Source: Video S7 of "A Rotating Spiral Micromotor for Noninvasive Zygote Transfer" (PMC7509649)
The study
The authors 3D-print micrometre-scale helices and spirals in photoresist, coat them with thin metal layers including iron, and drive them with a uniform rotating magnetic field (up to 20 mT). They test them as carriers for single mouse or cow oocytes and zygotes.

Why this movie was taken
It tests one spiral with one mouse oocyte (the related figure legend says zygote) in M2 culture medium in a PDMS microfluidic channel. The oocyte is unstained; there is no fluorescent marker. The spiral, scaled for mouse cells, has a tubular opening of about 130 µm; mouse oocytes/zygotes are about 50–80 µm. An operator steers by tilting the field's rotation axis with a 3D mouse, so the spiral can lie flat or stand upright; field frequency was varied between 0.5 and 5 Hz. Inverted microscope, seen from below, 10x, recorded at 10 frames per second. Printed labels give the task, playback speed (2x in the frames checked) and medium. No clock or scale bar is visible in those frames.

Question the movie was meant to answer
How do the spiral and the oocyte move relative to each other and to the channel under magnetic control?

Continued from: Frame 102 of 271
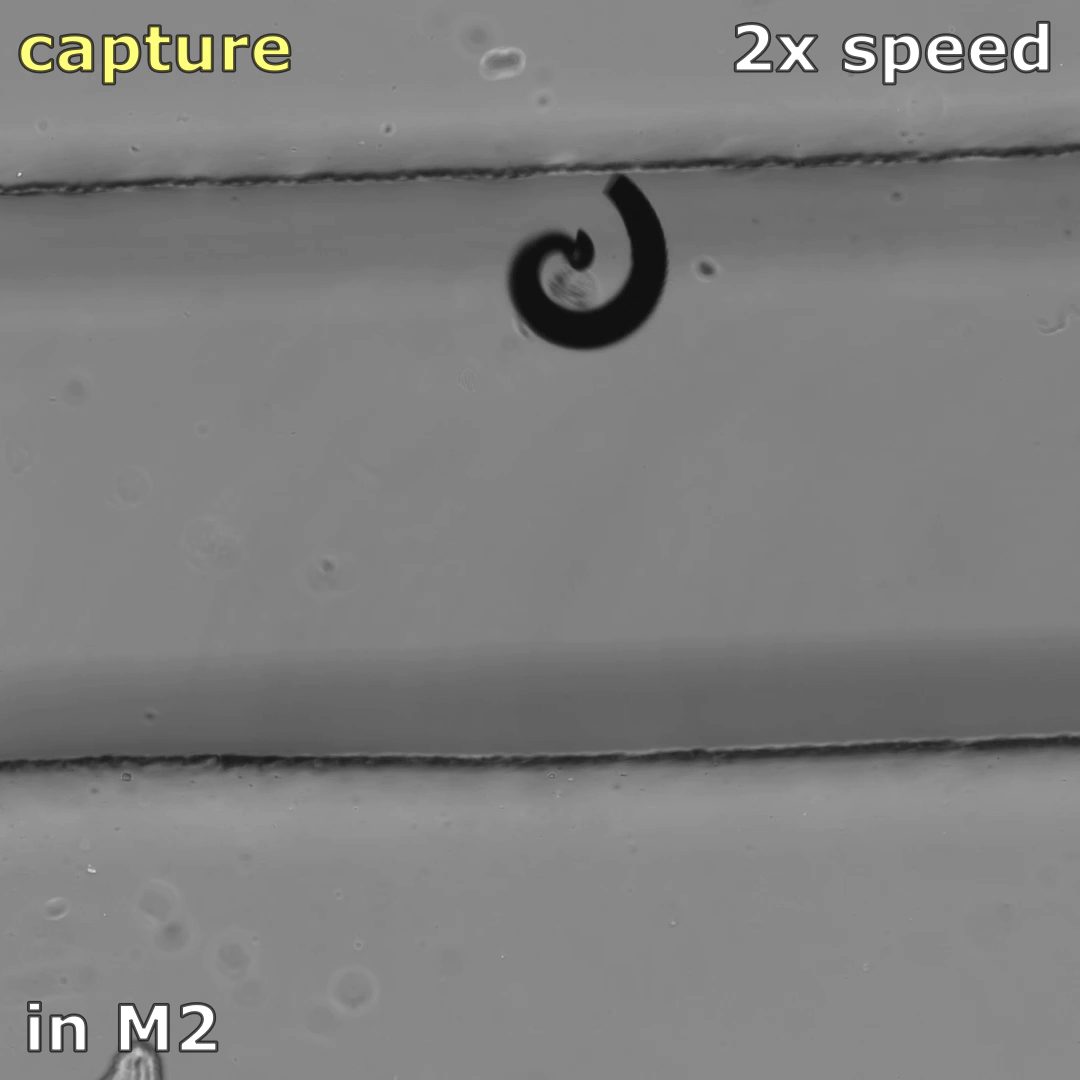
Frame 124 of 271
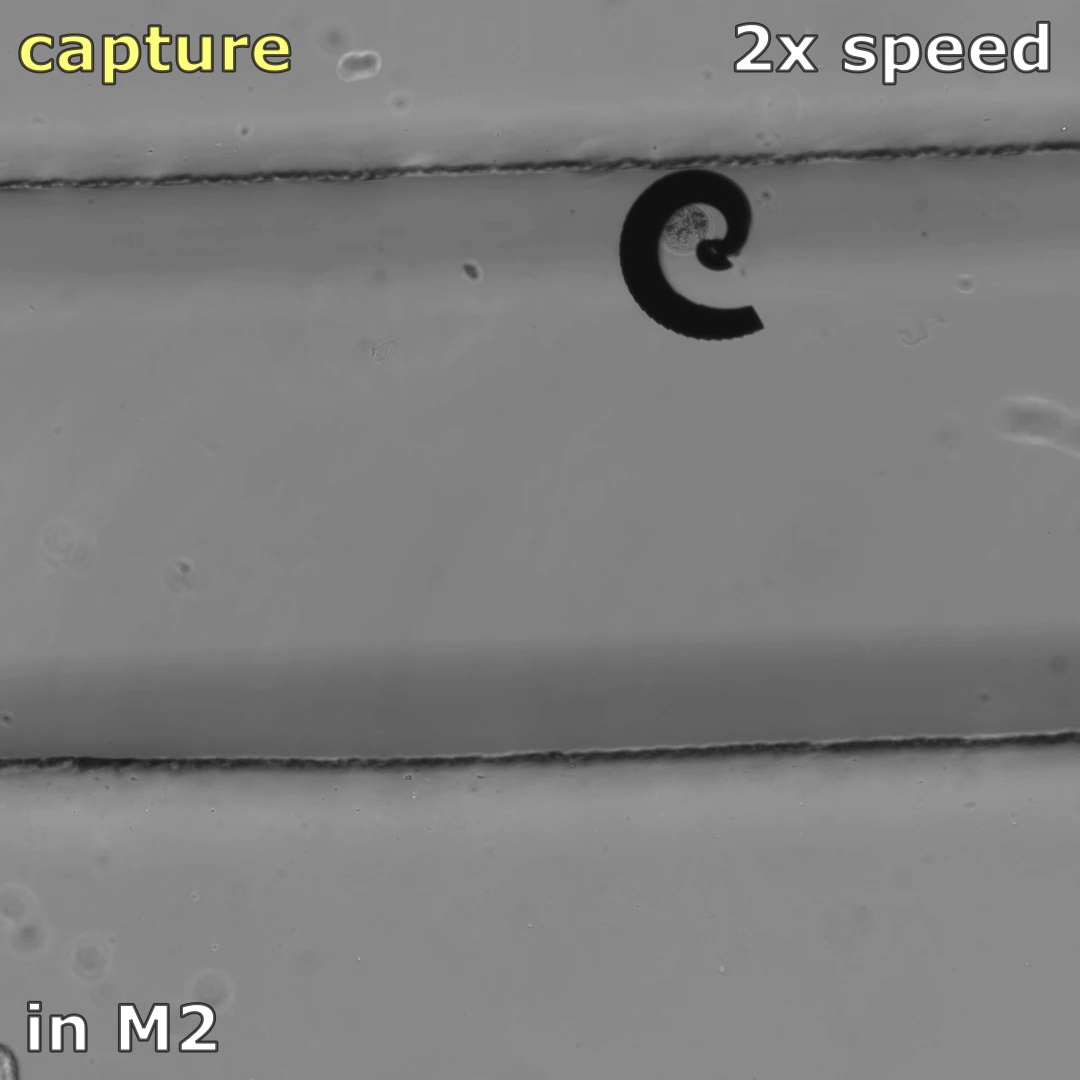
The spiral carries the oocyte about one and a half coil widths farther, then stops, and the cell stops with it. In the later part of the interval, neither moves relative to fixed channel marks or to the other, although the stage shifts the view. Neither visibly coasts, as expected where viscosity overwhelms inertia. The operator probably halted the field's rotation and laid the coil flat, since it comes evenly into focus.

The cell keeps the same place beside the inner tip through the last turns and the pause, so the deeper position is stable. During the pause it needs no spinning flow to stay caged, and it shows no drift from background flow. While moving, the spiral left a small free particle from ahead behind it and shifted backward, so its spin probably stirs the nearby medium.

With motion over, the cell is round with granular cytoplasm and a clear rim, supporting blur as the cause of its earlier streaks.

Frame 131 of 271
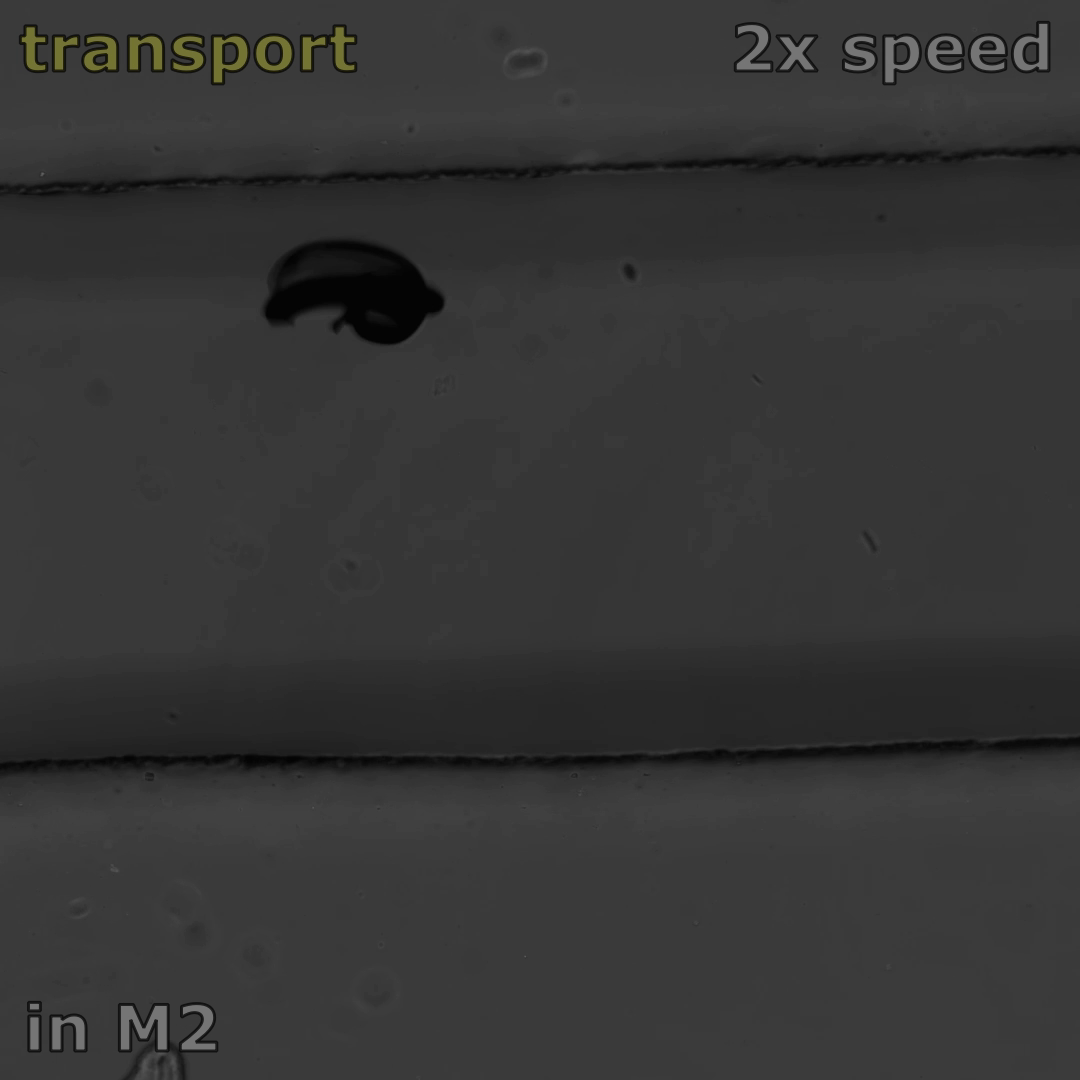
The spiral and oocyte first stay at rest together, with the cell fixed beside the inner tip. This extends the pause and again shows that the flat coil cages it without spin. The record then cuts to a new clip, and the task changes from capture to transport.

After the cut, the spiral lies about three coil widths back along the same stretch of channel, toward the corner where the cell was captured, judged by fixed marks. The capture run had carried the cell away from that corner, so transport begins by retracing the route. The move itself was not recorded, so its speed is unknown. The coil has left the wall and is strongly foreshortened, tipped well up from flat, so the operator has probably turned the field's axis toward the horizontal. An upright coil could roll on its rim like a wheel, with its windings shielding the cell from the floor and walls.

The tilted windings hide the oocyte, and the clip's dim opening limits detail. No free cell is evident in the channel, so it is probably still inside, but neither retention nor its condition is confirmed here.

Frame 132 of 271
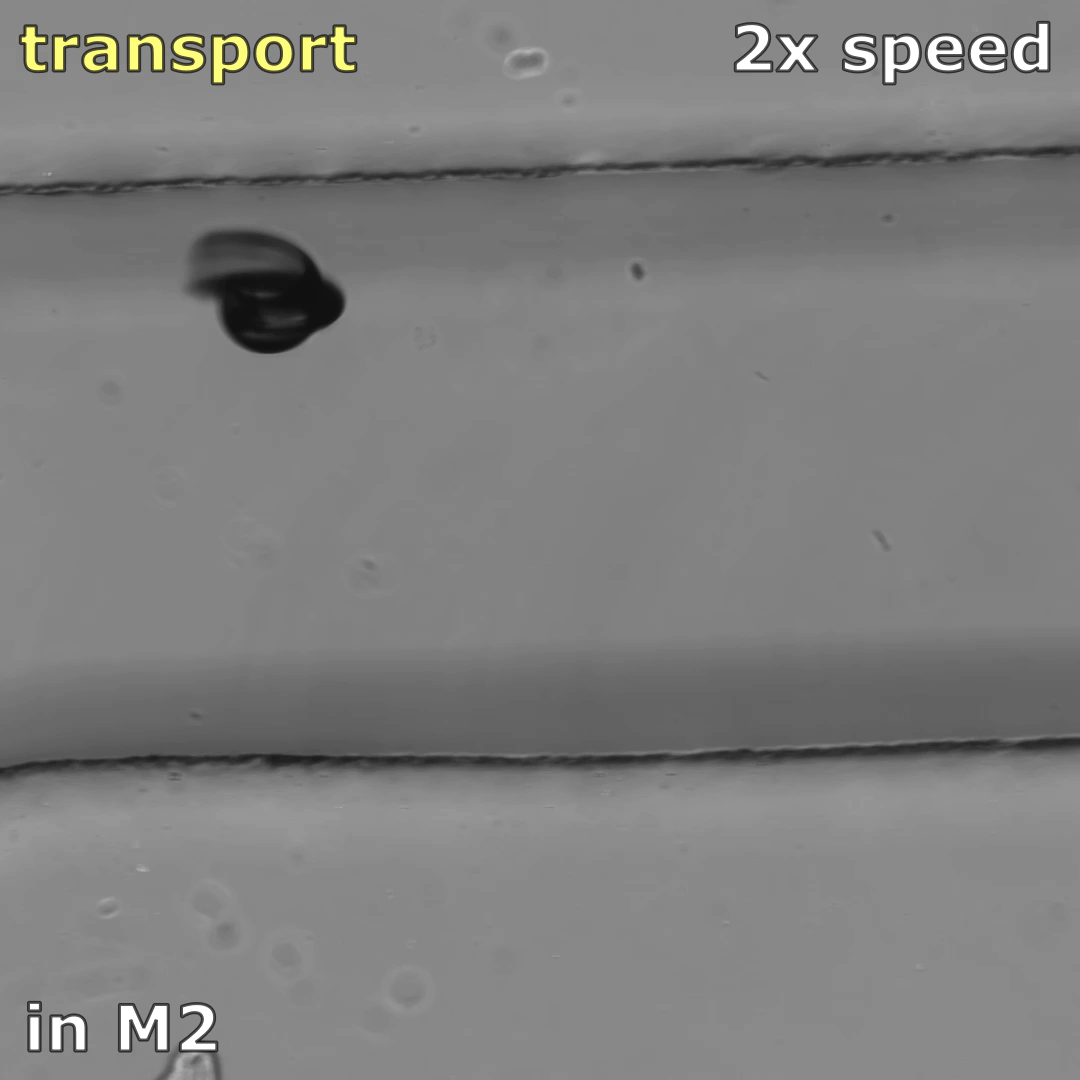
The spiral is now travelling as well as turning, advancing about half a coil width along the channel, nearly parallel to the wall. Distant particles and the walls show only a small, uneven stage shift, so the movement is the coil's own, with no sign of bulk flow carrying it. The change in its outline, with the open mouth no longer in view and the free arm end blurred, fits rotation about a tilted axis. In this posture, rim contact with the floor probably converts much more spin into travel than the flat coil did when it turned almost in place, although slip can't be measured from one step.

A faint particle beside the coil also seems to shift toward the wall, perhaps drawn by the stirred medium. Light gaps between the windings show no recognizable granular cytoplasm or clear rim, so I can't confirm the oocyte inside. I see no released cell behind the spiral, so it is probably still caged, but its condition is unknown.

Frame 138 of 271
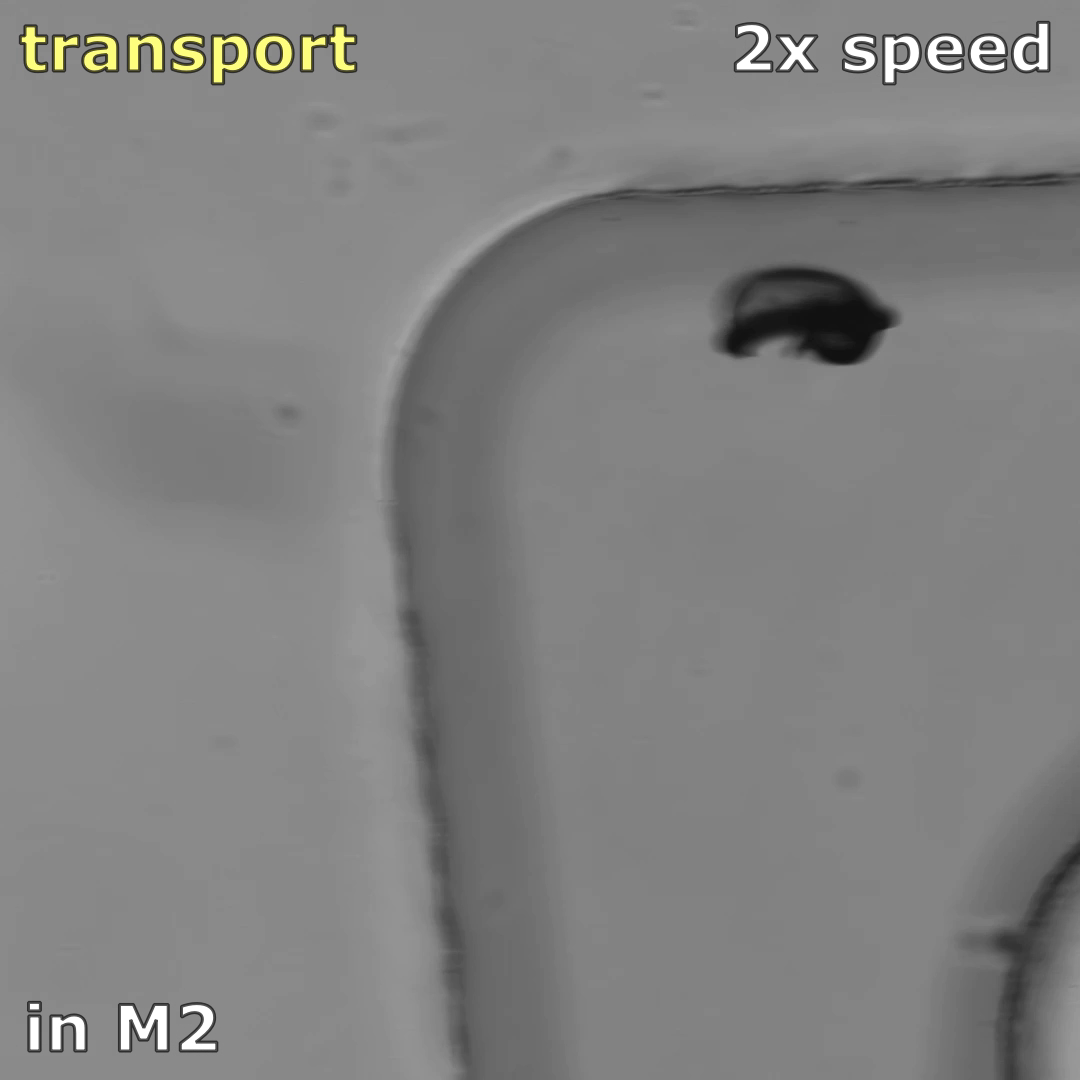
The tilted spiral now makes sustained progress, rolling about four coil widths along the channel to near its rounded end. This is the same corner where the oocyte was captured, so the spiral brings the cell back over the route it took out. Measured against fixed marks on the walls, the steps range from about half a width to about one width. The displayed frames seem unevenly spaced in time, so these differences need not be changes in speed. The spiral stays parallel to the wall but clear of it, so its drive probably comes from the rim working against the floor. A blurred particle in mid-channel keeps its place relative to the wall. If it is free rather than stuck, bulk flow is not carrying the spiral.

The coil stays strongly foreshortened while its arm and open side swap ends, as expected for continued turning about a tilted axis. The windings still hide the oocyte, and no granular cytoplasm or clear rim can be identified between them. No free cell appears along the route in view, so the oocyte is probably still caged, but its retention and condition remain unconfirmed.

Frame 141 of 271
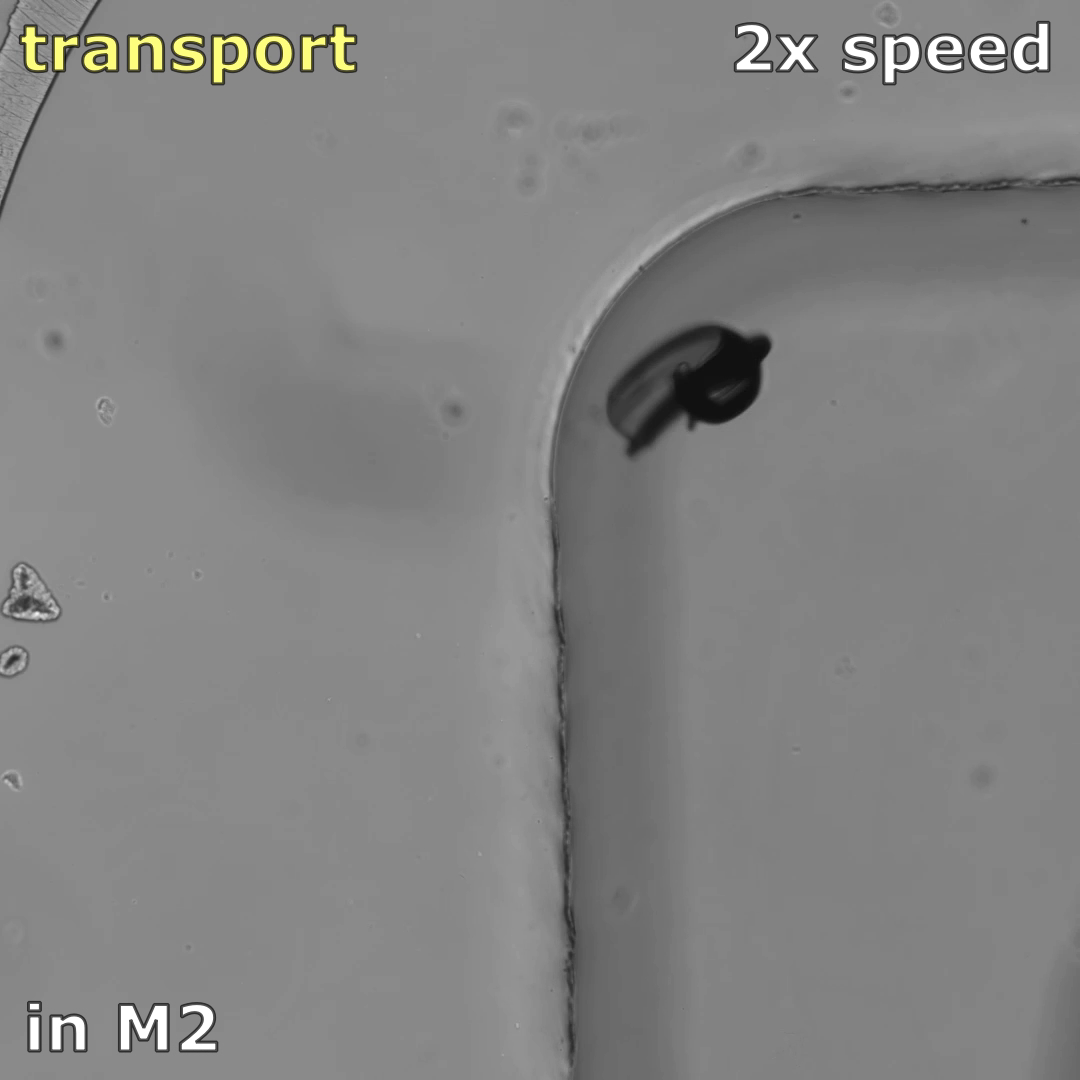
The spiral is steered around the bend of the channel, advancing about one and a half to two coil widths in fairly even steps. Its foreshortened coil first lies nearly parallel to the wall it has been following, then swings by roughly a third of a right angle toward the side channel, and its path bends the same way. Travel along the plane of the coil supports rim rolling like a wheel. A visible gap to the curved wall suggests that the operator turned the field's rotation axis, rather than the wall deflecting the spiral. The mid-channel particle again keeps its place, so if free it argues against bulk flow.

The rounded, dark part at the rear is probably the spiral's tubular windings, since an unstained oocyte would not be so opaque. The light gaps in it show no granular cytoplasm or clear rim. No released cell appears along the path, so the oocyte is probably still inside, but retention through the turn remains unconfirmed.

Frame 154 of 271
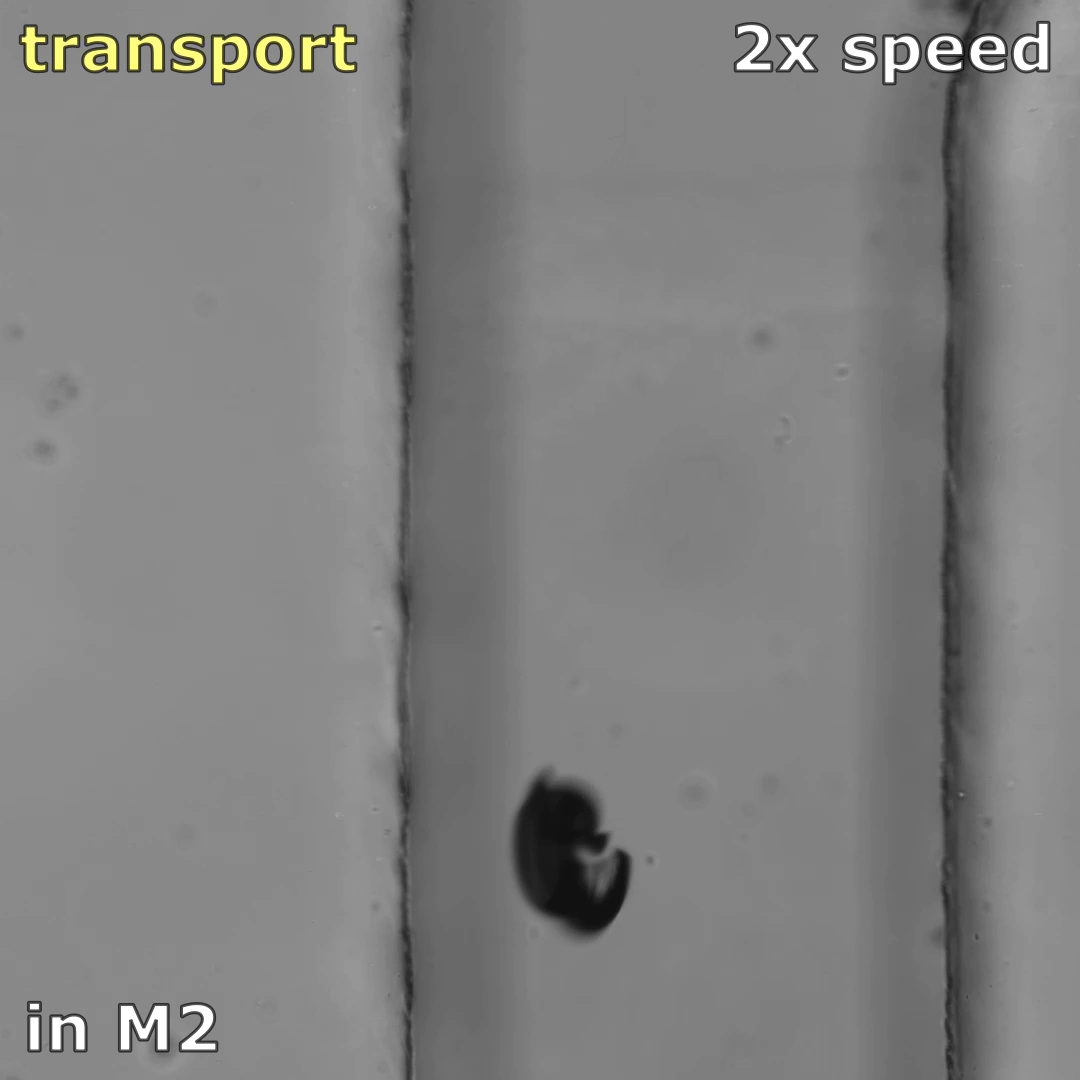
The spiral completes its turn into the straight channel and then rolls along it for roughly seven and a half coil widths, measured against fixed channel marks. The coil swings parallel to the wall early on and mostly keeps that heading, so the operator probably turned the field's axis and then held it steady. It also drifts about a third to half a width away from the wall, so travel is not purely wheel-like; a slight axis tilt or a steering correction could explain this.

The open side repeatedly faces mid-channel, with one view of it facing the wall, as expected from continued rotation. The hidden windings and uneven frame spacing do not let me count turns here. In the authors' comparison movie at a fixed 4 Hz in water, an upright spiral gained only about half a width per turn, far short of the roughly three widths expected from a coil rolling without slip. The floor therefore probably grips only partly here too.

Neither granular cytoplasm nor a clear rim shows between the opaque windings, and no released cell appears along the route in view. The oocyte is therefore probably still caged, but its retention and condition stay unconfirmed.

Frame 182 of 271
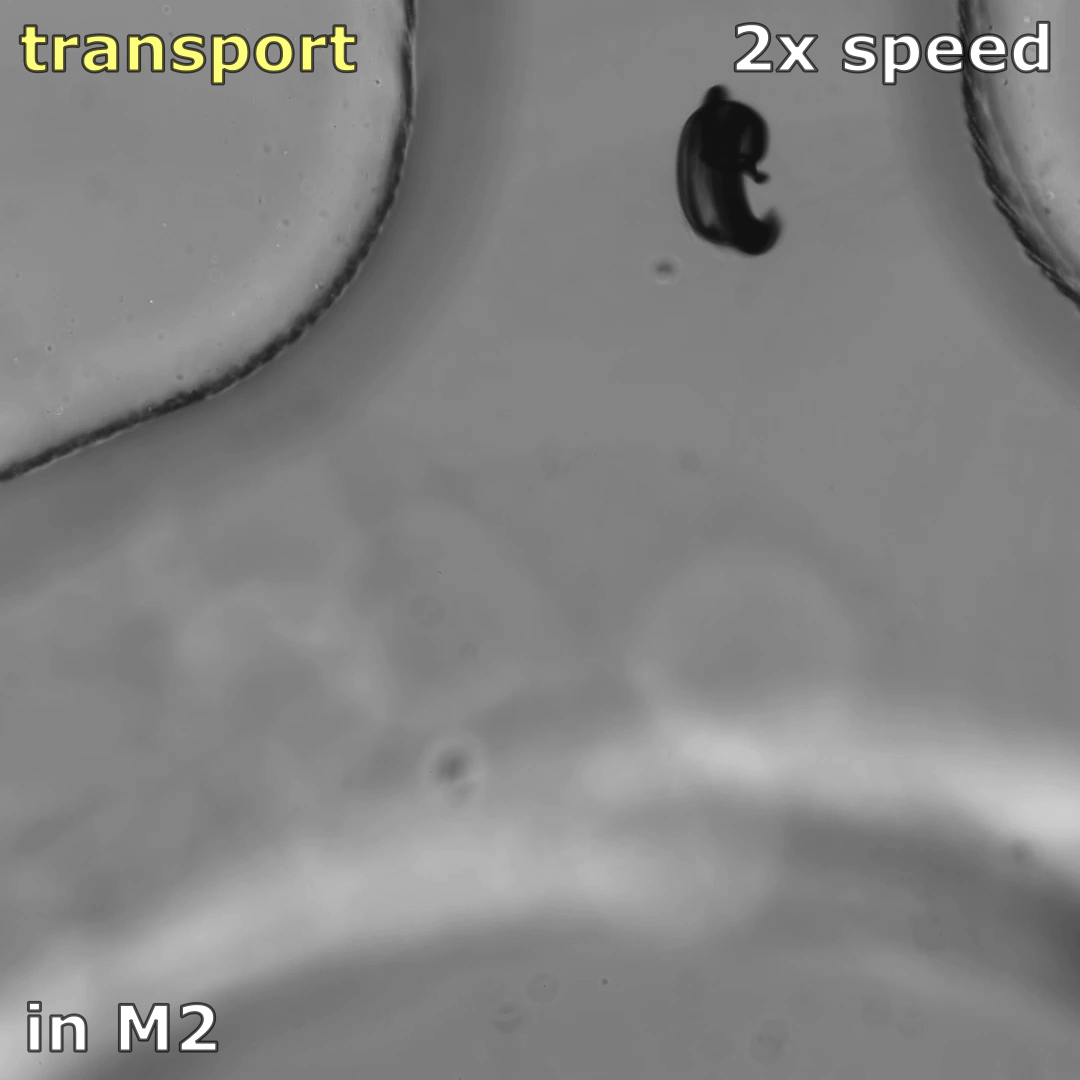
The spiral sustains its rolling to the end of the straight channel and reaches the mouth where the channel widens into a chamber. Measured against fixed marks, it covers about 16 to 17 coil widths in this interval, the longest uninterrupted run so far. Two equal stretches in the middle of the run each give nearly four and a half widths. That nearly constant pace fits steady drive from rim contact with the floor.

The coil stays strongly foreshortened and its open side switches sides, as expected for rotation about a near-horizontal axis. It also drifts from nearer one wall to mid-channel while keeping its heading. This is probably operator steering or a sideways screw-like push from the windings, since the walls are too far away to guide it.

A debris clump keeps its place as the spiral passes. If the clump is free, bulk flow is not carrying the spiral, and stirring doesn't reach that far.

No granular cytoplasm or clear rim shows between the windings. The speck beside the coil is too small to be the oocyte, and no released cell appears in view, so the oocyte is probably still caged, but unconfirmed.

